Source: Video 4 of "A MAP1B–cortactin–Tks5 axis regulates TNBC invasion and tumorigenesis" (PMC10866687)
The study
The authors work mainly with cultured human MDA-MB-231 triple-negative breast cancer cells. They ask what the microtubule- and actin-binding protein MAP1B does in migration, invasion and invadopodia (actin-rich membrane protrusions that degrade extracellular matrix), and how it relates to the invadopodia proteins cortactin and Tks5.

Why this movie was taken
It belongs to the part examining where Tks5, a scaffold protein of invadopodia, is found in cells, here in a living cell rather than a fixed one. The cell stably expresses GFP-Tks5 (green, the only channel); no knockdown or drug is mentioned. Cells were plated on gelatin- or fibronectin-coated glass-bottom dishes for 3-7 h, then imaged by laser-scanning confocal microscopy with temperature and CO2 control. Single panel, one frame per second for 120 s, played at 15 frames per second. No clock or scale bar is visible in the frames seen. Video 5 is a crop of this movie.

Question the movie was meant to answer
How is GFP-Tks5 distributed in a living cell, and does that distribution change over two minutes?

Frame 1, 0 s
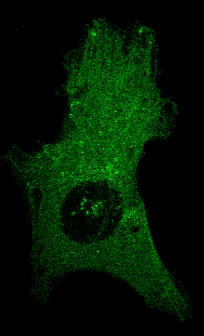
This is a single MDA-MB-231 breast cancer cell, spread and polarised on matrix, expressing GFP-tagged Tks5. Tks5 is a scaffold: in other work, its PX domain binds membrane phosphoinositides and its five SH3 domains gather actin regulators, helping invadopodia mature around a cortactin-rich actin core and recruit matrix-degrading proteases. The movie asks whether Tks5 stays put or redistributes within two minutes.

At the start, most Tks5 appears to be a cytoplasmic pool, filling the cell body and broad protrusion but largely excluded from the nucleus. Within that pool it forms many fine puncta, some in faint rows along the protrusion's long axis. These rows could reflect association with cytoskeletal tracks, though with no actin or microtubule marker, and with pixel noise, that is a guess. Tks5 is also enriched in patches beside the nucleus, perhaps on membrane compartments, and in small foci near the protrusion's tips.

The brightest cluster lies within the nuclear outline. It may be invadopodia on the ventral surface beneath the nucleus, a common site, but intranuclear GFP is possible; one optical plane cannot decide. The concave edge between two tapering extensions suggests tension at the rear, with the ragged protrusion probably leading; one frame cannot show migration.

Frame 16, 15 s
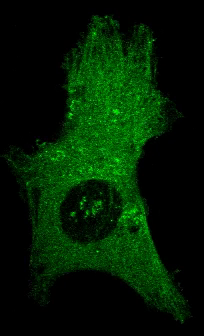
Over these 15 s, Tks5 shows two behaviours: some assemblies hold their place while others form or change within seconds. The cluster within the nuclear outline keeps nearly the same arrangement of foci, so it is an anchored structure rather than drifting vesicles. Faint straight Tks5 streaks also cross one side of the nuclear area from the first seconds onward. In the study's companion recording of another cell with labelled tubulin, similar Tks5 lines crossing the nucleus overlie microtubules, so these are probably fibres passing just above or below the nucleus. They place the optical plane near a nuclear surface but do not show what the foci are.

In the protrusion, a Tks5 focus becomes distinct by about 12 s and is brighter at 15 s, either by local assembly or by a vesicle entering the plane. Small ring-like Tks5 structures persist at the flank, and another becomes clearer on the same side of the cell, nearer the nucleus; they could be membrane compartments or ruffles.

The cell edge is active too: the side lobe loses its rounded, Tks5-rimmed outline and draws out into a thin point, probably through actin-driven ruffling, and the front tip edges slightly forward. The whole cell dims until about 3 s and then brightens, which probably reflects focus or detection rather than new Tks5.

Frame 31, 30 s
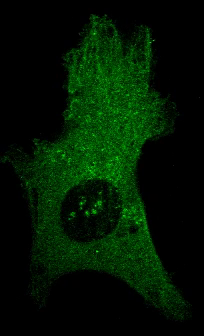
The cell's Tks5 assemblies now separate more clearly by lifetime. The focus that formed in the protrusion shrinks by 18 s and is almost gone by about 20-22 s, so it lasted only about 10 s. The cluster within the nuclear outline keeps its layout over the same period, so bleaching or a general focus shift is unlikely to explain the loss. The focus probably came apart or was a vesicle leaving the plane; in other work, mature invadopodia last many minutes or longer, so it was probably not one. The ring near the nuclear shoulder also breaks up within a few seconds into scattered puncta, as a remodelling membrane compartment or ruffle might.

Along the protrusion's flank, the bright Tks5 patches dim while a small arc beside them brightens at about 22-25 s and then fades, leaving rounded bulges in the edge. The side lobe's point broadens into a frayed fringe by 28-30 s, consistent with reversible ruffling. The cell body and nucleus stay in place.

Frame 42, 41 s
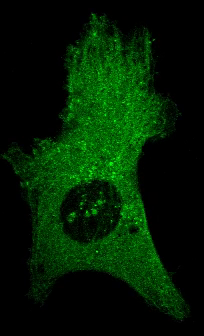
Tks5 keeps its two behaviours: the cluster within the nuclear outline holds its layout, while membrane-associated pools nearby rearrange. One focus at the cluster's side opens from a few dots into a larger, ring-like shape by 41 s. This could be a rosette-like invadopodial arrangement or a slightly different optical plane, since the streaks crossing the nuclear area also become clearer. The lone focus behind the nucleus also stays in place, so some small assemblies persist too.

Just ahead of the nucleus, Tks5 puncta gather into a brighter patch from about 32-34 s, and more are distinct by 41 s. Their crowded perinuclear position suits endosomes or Golgi-related vesicles, though without a membrane marker that is a guess; part of the gain follows the cell-wide brightening.

At the edge, the flank's rounded bulges collapse into a small tuft, and the frayed side lobe regains a rounded outline, supporting reversible ruffling. The cell body does not advance.

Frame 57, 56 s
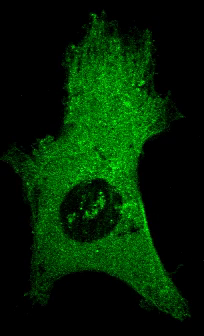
The Tks5 cluster within the nuclear outline is now remodelling: its separate foci on one side crowd together from about 48 s and form a nearly continuous, curved band by 54-56 s, while the ring-like focus opposite stays in place. Merging invadopodia could look like this, but so could a changing optical section through an indented nucleus. The two readings need not exclude each other: in melanoma cells, invadopodia beneath the nucleus press indentations into it (PMC4377574). The streaks crossing the nucleus fade and a Tks5 line enters from its side, yet the cluster stays bright, so the streaks and the cluster are separate structures.

Ahead of the nucleus, the crowded Tks5 puncta become less distinct, and a narrow Tks5-poor cleft opens from about 48 s, probably as an organelle enters the plane and excludes the cytoplasmic pool. The lone focus behind the nucleus persists.

In the protrusion, two new Tks5 foci become distinct by about 47 s: one near the side lobe, growing out of a faint spot seen a few seconds earlier and strengthening beside a small dark void, and one deeper in the protrusion. Both are still bright at 56 s and could be vesicles, ruffles or young adhesive structures. The lobe itself draws into a point again by about 53 s, and the opposite flank's bulge flattens, so ruffling continues without net advance.

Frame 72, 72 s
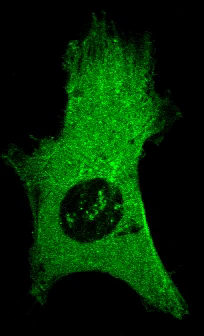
The optical section through the cell appears to rise away from the matrix over these 15 s, changing which Tks5 structures are seen. Tks5 signal in the thick body climbs by about a quarter and behind the nucleus by more, while the thin front flank dims by about a quarter and the nuclear outline widens slightly. New Tks5 would not dim the thin front, whereas a higher plane would; thickening of the cell body is a less likely alternative. The many discrete puncta in the protrusion thin out, and the lone focus behind the nucleus fades from about 58 s, probably because both lie low in the cell.

The central cluster stays bright. Its curved band looks looser by 72 s, so the crowding was not a lasting merger. At the nucleus's side, Tks5-containing cytoplasm that indented the outline is reduced to a few isolated puncta just inside a smoother edge, as expected for a nuclear fold crossed at a new level. Some central foci could likewise be cytoplasm in folds, so the ventral invadopodia reading remains unproven.

The Tks5 focus beside the small void fades by about 65 s, roughly 20 s after it became distinct, while its deeper neighbour is still visible near 70 s. The cleft ahead of the nucleus closes and a Tks5 patch stands out there. The side lobe keeps its point, which frays, and a small ruffle unfolds on the lobe's rear margin from about 67 s.

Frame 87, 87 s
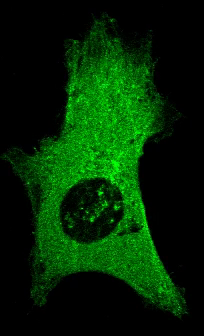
The cell mostly holds its Tks5 pattern over these 15 s, and the patch just ahead of the nucleus proves longer-lived than the foci in the protrusion. It looks compact at 75-79 s and then broadens into neighbouring puncta by 82-87 s, but its core stays in place. Faint Tks5 lines seem to converge on it. In the companion recording of another GFP-Tks5 cell, Tks5 lines and microtubules converge together beside the nucleus, so this patch is probably at the microtubule-organising centre, with Golgi or recycling endosomes around it. In other work, compartments storing the invadopodial protease MT1-MMP cluster around the centrosome ahead of the nucleus (PMC6015082). Individual puncta would then shift around a fixed centre.

Within the nuclear outline, the Tks5 cluster keeps its position while its curved band separates further into foci, and the small group at the opposite side dims into a looser ring. Local remodelling or a slight focus change could do this, so invadopodia remain unproven.

At the edge, the ruffle on the side lobe's rear margin spreads outward from about 75 s until it runs along most of that margin by 87 s, while the lobe keeps its point and the tiny bulge nearer the nucleus flattens. The lobe's interior loses Tks5 signal, and the front tip's spikes give way to a more rounded fringe. The edge remodels without the cell advancing.

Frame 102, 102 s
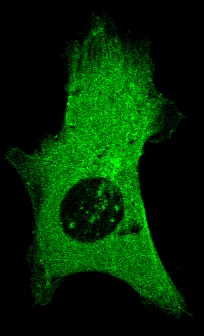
The cell reshapes its thin margins while its central Tks5 assemblies stay in place. From about 95 s the side lobe spreads by roughly a third into a broader sheet that keeps its pointed tip, with little Tks5 inside but a fine Tks5 rim by 99-102 s. A thin lamella holds little cytoplasm, so the rim probably marks a folded or ruffling edge, perhaps with membrane-bound Tks5. The point stays at the same place while the sheet fills in around it, as if it were an anchored spike or adhesion site.

Both rear extensions change. One draws out a fine, straight spike by 99-102 s. The other gathers Tks5 foci near its base from about 91 s, forming a short row by 102 s, while a thin sheet bulges from its side. Moving vesicles or newly assembling foci could produce that row. A Tks5 focus also brightens near the front tip from about 97 s.

The juxtanuclear patch persists, and small Tks5-poor voids become clearer beside it and in the protrusion. They are probably vesicles or droplets excluding the cytoplasmic pool, made more visible by a slight focus change.

Within the nuclear outline, the group that had loosened into a ring condenses into a brighter focus by 102 s, so its dimming was reversible. Whether these are invadopodia remains open.

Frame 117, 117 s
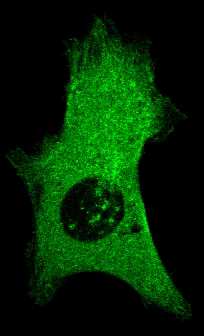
The cell's Tks5 rim on the side lobe strengthens and then thins. At about 107-113 s it is roughly three times brighter than the lobe's interior, and at 117 s still about twice as bright, while the lobe keeps its point. The interior hardly changes, so the rim gained Tks5 signal locally, through a thicker folded edge or through recruitment to membrane; this channel alone cannot separate them.

The boundary between cytoplasm and nucleus also shifts. From about 112 s, punctate Tks5-containing cytoplasm next to the juxtanuclear patch encroaches on the front margin of the nucleus, and the elongated focus there partly blends into it by 117 s. A nuclear fold or sloping nuclear surface entering the optical plane would explain this, so some foci inside the outline may be cytoplasm in indentations. The deeper foci keep their positions, though several look fewer and more compact by 112-115 s; their identity stays unresolved.

The juxtanuclear patch becomes more elongated but persists, while the small voids beside it become hard to see by about 112 s, as mobile vesicles might.

The rear extension's fine spike broadens into a small rounded lamella by about 108-115 s, a ruffle spreading from a spike. The Tks5 foci in the other rear extension dwindle, and the front-tip focus dims. Ruffling therefore continues without net migration.

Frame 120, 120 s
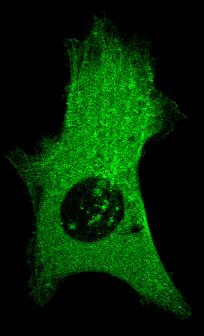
The cell changes little in these last three seconds, so its Tks5 layout at the end is much as it was at 117 s. Fine Tks5 streaks along the protrusion's long axis become clearer by 120 s, as do lines in the rear side extension. Such alignment suits Tks5 along actin bundles or microtubules, or cytoplasm squeezed between them; in the companion recording of another cell, many Tks5 lines overlie microtubules. A small focus shift could reveal them this quickly, so recruitment need not be involved.

The juxtanuclear patch and the foci within the nuclear outline persist, and the side lobe stays pointed.

Over two minutes, then, this cell keeps a large cytoplasmic Tks5 pool and a few long-lived assemblies, while foci in the protrusion last from about 10 s to more than 45 s and the edges ruffle without net advance. Part of the change seen, especially between about 56 and 75 s, probably comes from the optical plane rising through the cell. Persistence alone does not make the central foci invadopodia: that would need cortactin or actin, matrix degradation, and a z-stack to separate ventral structures from nuclear folds or intranuclear GFP.

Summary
Tks5 in this cell behaves as a large cytoplasmic pool with local assemblies of different lifetimes. In other work, Tks5 links membrane phosphoinositides to actin regulators at invadopodia and tethers protease-carrying vesicles there (PMC5201011). Here the pool fills the body and protrusion and is largely excluded from the nucleus, with a cluster of foci inside the nuclear outline (0 s). Foci in the protrusion last from about 10 s (about 12-22 s) or 20 s (about 45-65 s) to over 45 s at the front tip (0 to about 47 s). A patch just ahead of the nucleus holds its place from about 60 s to the end while neighbouring puncta shift, and faint Tks5 lines converge on it. The central cluster persists throughout but rearranges: its foci crowd into a band by 54-56 s, loosen by 72 s and differ clearly in layout between 0 and 120 s. The side lobe frays, rounds and points, probably by actin-driven ruffling, and from about 53 s keeps its point while ruffles spread around it; the cell body does not advance. Between about 56 and 75 s the thick body brightens while the thin front dims, so the optical plane probably rises away from the matrix.

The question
The movie answers this partly. GFP-Tks5 is mostly diffuse and finely punctate in the cytoplasm, with foci within the nuclear outline, a patch beside the nucleus and faint streaks along the protrusion (0, 30 and 120 s). The broad distribution stays stable over two minutes, but local assemblies change: protrusion foci come and go, and the central foci rearrange (compare 0, 72 and 120 s). The lone focus behind the nucleus, steady for almost a minute, and many protrusion puncta fade as the plane appears to rise, so their loss need not be turnover. The authors' caption for the crop of this movie, around the nucleus, calls it vesicular trafficking; shifting puncta fit that, but without a membrane marker this movie cannot confirm vesicles. Without actin, cortactin or matrix degradation, no focus can be called an invadopodium, and one cell shows no general rule.

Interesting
1. Tks5 foci persist within the nuclear outline while rearranging, and stay bright as low-lying puncta fade. They could be ventral invadopodia, which in melanoma cells indent the nucleus above them (PMC4377574), cytoplasm in other nuclear folds, or intranuclear GFP. I am confident they are present, but not which they are. Fast z-stacks with lamin and cortactin markers on fluorescent gelatin would separate these.

2. A Tks5 patch keeps its core ahead of the nucleus where faint Tks5 lines converge (clearest from about 60 s). In the companion recording of another GFP-Tks5 cell, Tks5 and tubulin lines converge together beside the nucleus, so this is probably the microtubule-organising centre. Its persistence is fairly clear; its identity is a guess in this cell. Co-imaging tubulin, centrosome, Golgi and Rab11 markers, with brief nocodazole, would test it.

3. The side lobe's Tks5 rim strengthens from about 102 s to roughly three times the interior at 107-113 s, while its point stays put and the sheet fills around it. The rim may be membrane recruitment or simply a folded edge. The brightening is clear; recruitment is uncertain. A membrane dye or free fluorescent protein for ratio imaging, plus a PX-domain mutant, would test it.

